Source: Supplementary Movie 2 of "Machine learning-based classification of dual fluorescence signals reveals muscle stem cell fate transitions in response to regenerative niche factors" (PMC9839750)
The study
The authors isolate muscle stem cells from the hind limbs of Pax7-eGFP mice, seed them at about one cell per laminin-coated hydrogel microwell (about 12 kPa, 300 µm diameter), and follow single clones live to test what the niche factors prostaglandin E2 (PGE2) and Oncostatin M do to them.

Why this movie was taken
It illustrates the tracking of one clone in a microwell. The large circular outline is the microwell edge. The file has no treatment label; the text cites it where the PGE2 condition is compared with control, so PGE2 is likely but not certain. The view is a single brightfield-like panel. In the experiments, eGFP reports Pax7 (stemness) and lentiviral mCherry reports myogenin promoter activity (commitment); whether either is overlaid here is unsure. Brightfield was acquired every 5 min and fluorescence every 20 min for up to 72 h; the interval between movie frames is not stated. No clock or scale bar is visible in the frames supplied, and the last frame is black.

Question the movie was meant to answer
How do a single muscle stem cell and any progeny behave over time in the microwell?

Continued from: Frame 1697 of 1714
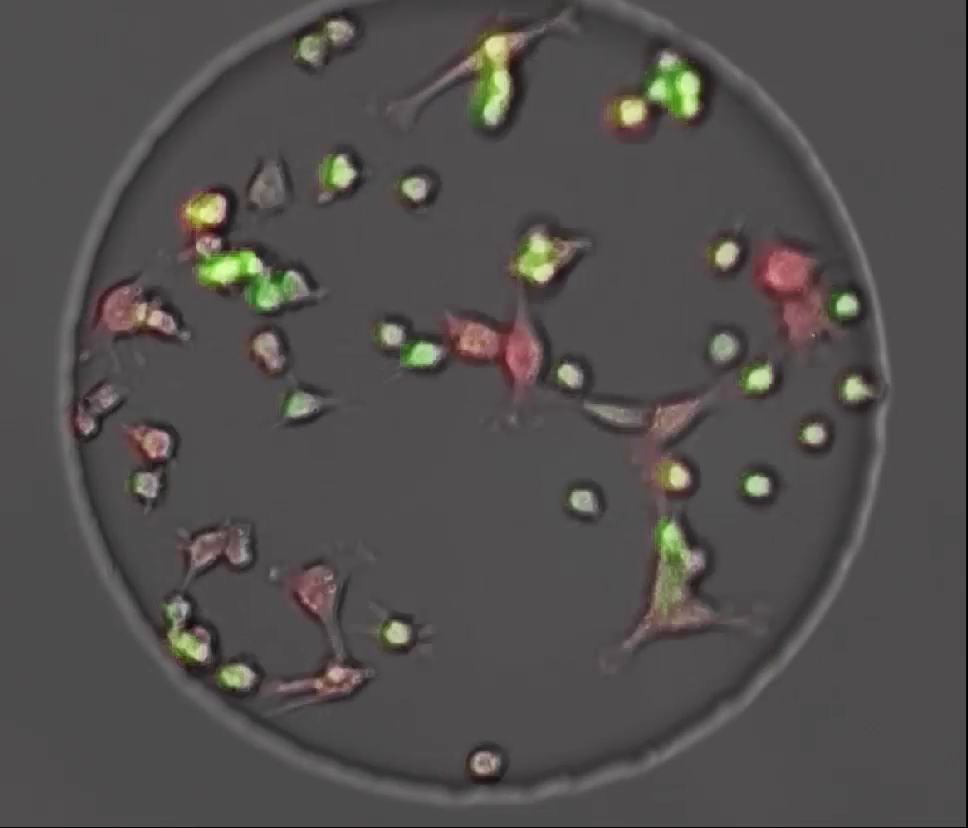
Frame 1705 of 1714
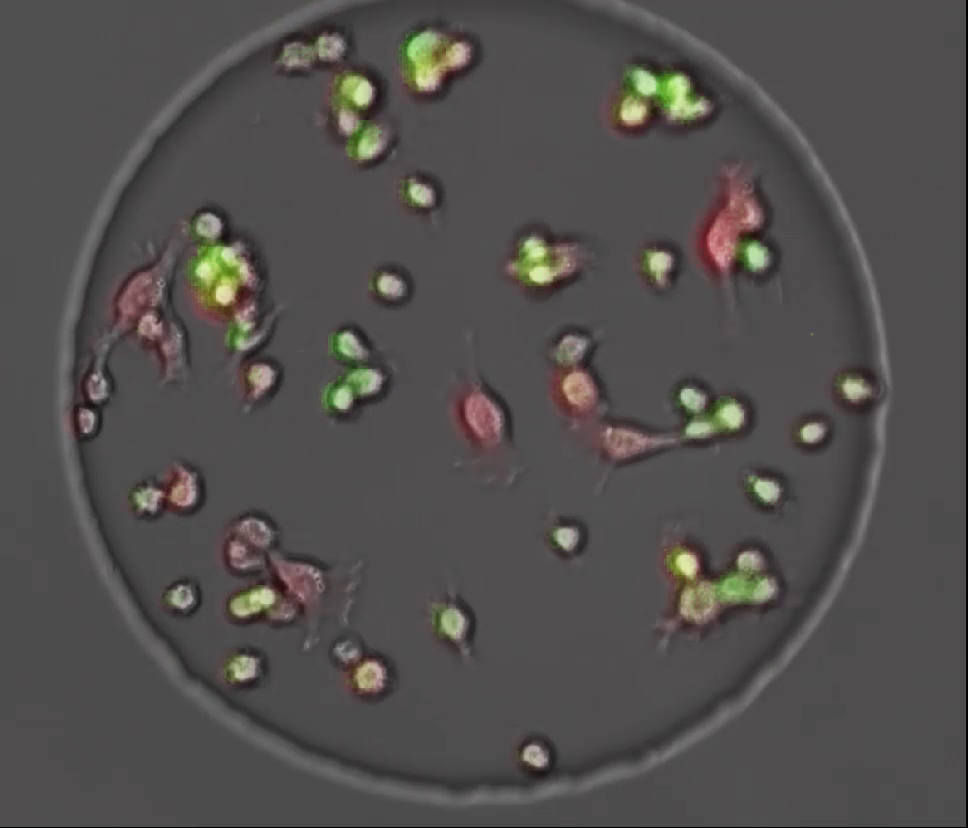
The two warm cells at the well centre separated, so their contact was transient touching, not fusion. One rounded up and crawled about 25 µm away from the meeting point, then became a strongly warm oval. The other is probably the paler cell carrying both signals that now lies to its right, though their crossing paths make that identity less certain.

By the upper-right wall, one likely warm cell stretched to about 50 µm, then shortened within a few frames; two warm lobes again overlap there, so fusion remains undemonstrated. The 70 µm cell at the upper edge and the process-bearing cell at lower right also appear to have retracted, which fits adhesion release during migration, not myotube growth.

The Pax7-positive trio left of centre gathered from existing neighbours. The rounded cell at the bottom edge moved about 20 µm without dividing, so rounding was probably migratory. About 60-65 cells remain distinguishable, with no clear division or death: an expanded clone still mixing Pax7-positive cells with a myogenin-positive minority, if the warm signal is mCherry.

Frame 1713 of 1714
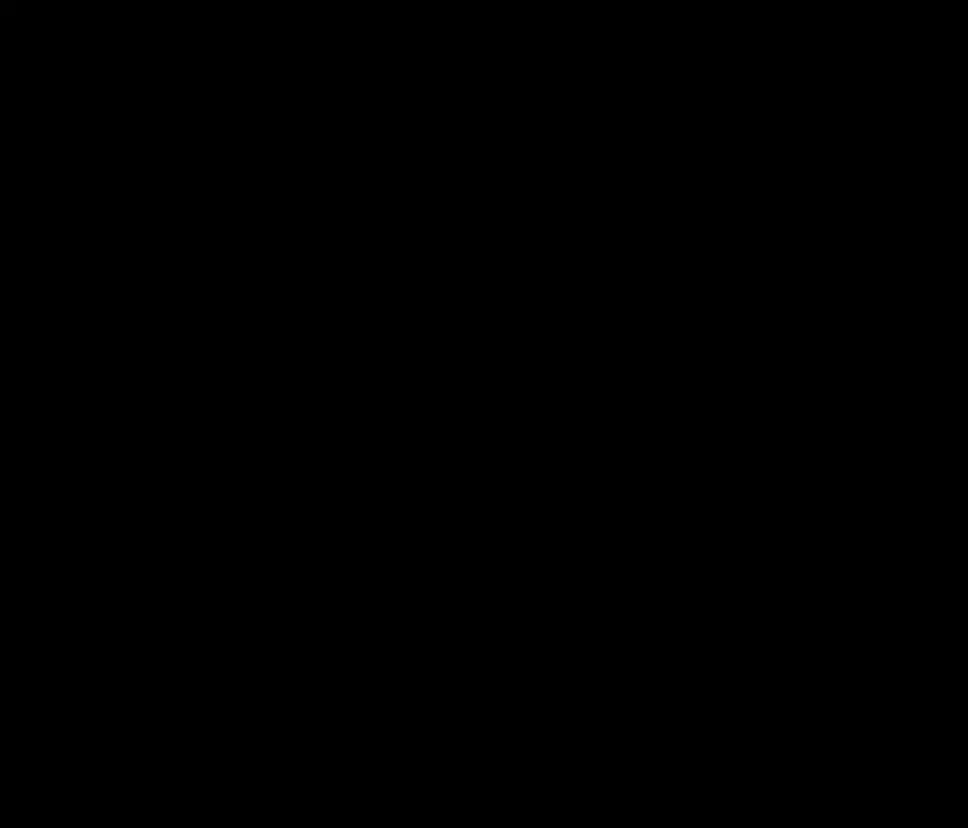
The clone was still migrating and exchanging neighbours when the cells were last visible; the black frame only ends the recording. The myogenin candidate near the well centre stretched from an oval into a roughly 70 µm spindle and stayed extended, its lower process touching a small round cell. Its earlier shortening makes another reversible protrusion likelier than myotube formation.

By the upper-right wall, the overlapping warm lobes gave way to several separate bodies, again favouring contact over fusion, although reporters were not overlaid to confirm identities. Nearby compact cells strung out along the upper edge, while the group right of centre spread and overlapped. The round cell at the bottom edge never divided.

One stem cell thus produced about 60-65 visible descendants, with no clear death or fusion. Pax7-positive cells coexist with a probable myogenin-positive minority, if the warm signal is mCherry. Without a treatment label or matched control, this clone alone cannot show that PGE2 caused the expansion.

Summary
A single muscle stem cell adhered to laminin, crawled, and repeatedly divided, building a clone of about 60-65 cells. It was alone and polarised at frame 1, divided near frame 165, and its descendants numbered two by frame 217, three at 433, seven at 649, about twelve at 865, 23 at 1081, 35 at 1297 and 60 at 1561. The first gap between rounds of division was about 260 frames, and later ones were nearer 200. Reporter overlays recur every eight frames, matching the 20-minute fluorescence schedule, so these gaps are about 11 and 8 hours and the whole movie spans about 71 hours.

Between divisions, the cells alternated between rounded and stretched forms, probably through cycles of adhesion and release, and mixed across the well. Net growth was small after about frame 1577, although at least one Pax7-bright cell still divided near frame 1582. Pax7-eGFP persisted in many cells. A distinct warm signal, probably myogenin-reporter mCherry, appeared in single cells from about frame 1369 and in several by 1489-1513, suggesting early commitment. Both reporters then brightened together between frames 1609 and 1624, even in cells that barely moved. That step is probably an imaging change, so signals before and after it should not be compared directly. No fusion or death was clearly seen, though one cell blebbed near frame 1690.

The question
The movie partly answers the question. It clearly shows one stem cell proliferating into a motile clone: compare frame 1 with frames 1081 and 1597. Frame 1673 supports mixed states, because Pax7-bright compact cells lie near a warm spindle with little Pax7 signal, but the overlay is unlabelled and many Pax7-positive cells also carry some warm signal.

Crowding prevents a complete lineage tree, so when cells diverged, and whether divisions were asymmetric, is unknown. Pax7-eGFP can also outlast Pax7 expression, so brightness does not prove self-renewal. Of the paper's other two clones, also unlabelled, Supplementary Movie 1 reaches roughly 35-45 cells, most of them warm from early on, and Supplementary Movie 3 only about five. This clone grew most, but one clone per movie cannot show what PGE2 did. The last frame is black and adds nothing.

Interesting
1. Early divisions were loosely clustered, then spread out, and the first cycle was the longest. Satellite cells on fibres averaged 10 hours between the first and second divisions and 8 between the second and third (PMC3157006), close to this clone. Relatives may inherit similar cycle lengths that drift apart; late slowing might also include cycle exit. I am confident of the early rhythm and unsure about exit, since the late plateau is shorter than one cycle. A FUCCI cell-cycle reporter with a nuclear label, followed by EdU, would test this.

2. The first division came about 7 hours into the movie, whereas satellite cells filmed on fibres first divided at various times 24-48 hours after harvest, the window observed (PMC3157006). This founder was probably already activated. Recording time since isolation and comparing Ki67 or EdU at the start would test this.

3. Stretching, alignment and touching repeatedly reversed, and some warm cells touched and separated. Morphology alone may poorly predict commitment, and contact may precede fusion competence. I am confident about reversibility, less so about its meaning. Tracking shape with verified myogenin and myomaker reporters, plus two-colour fusion assays, would test it.

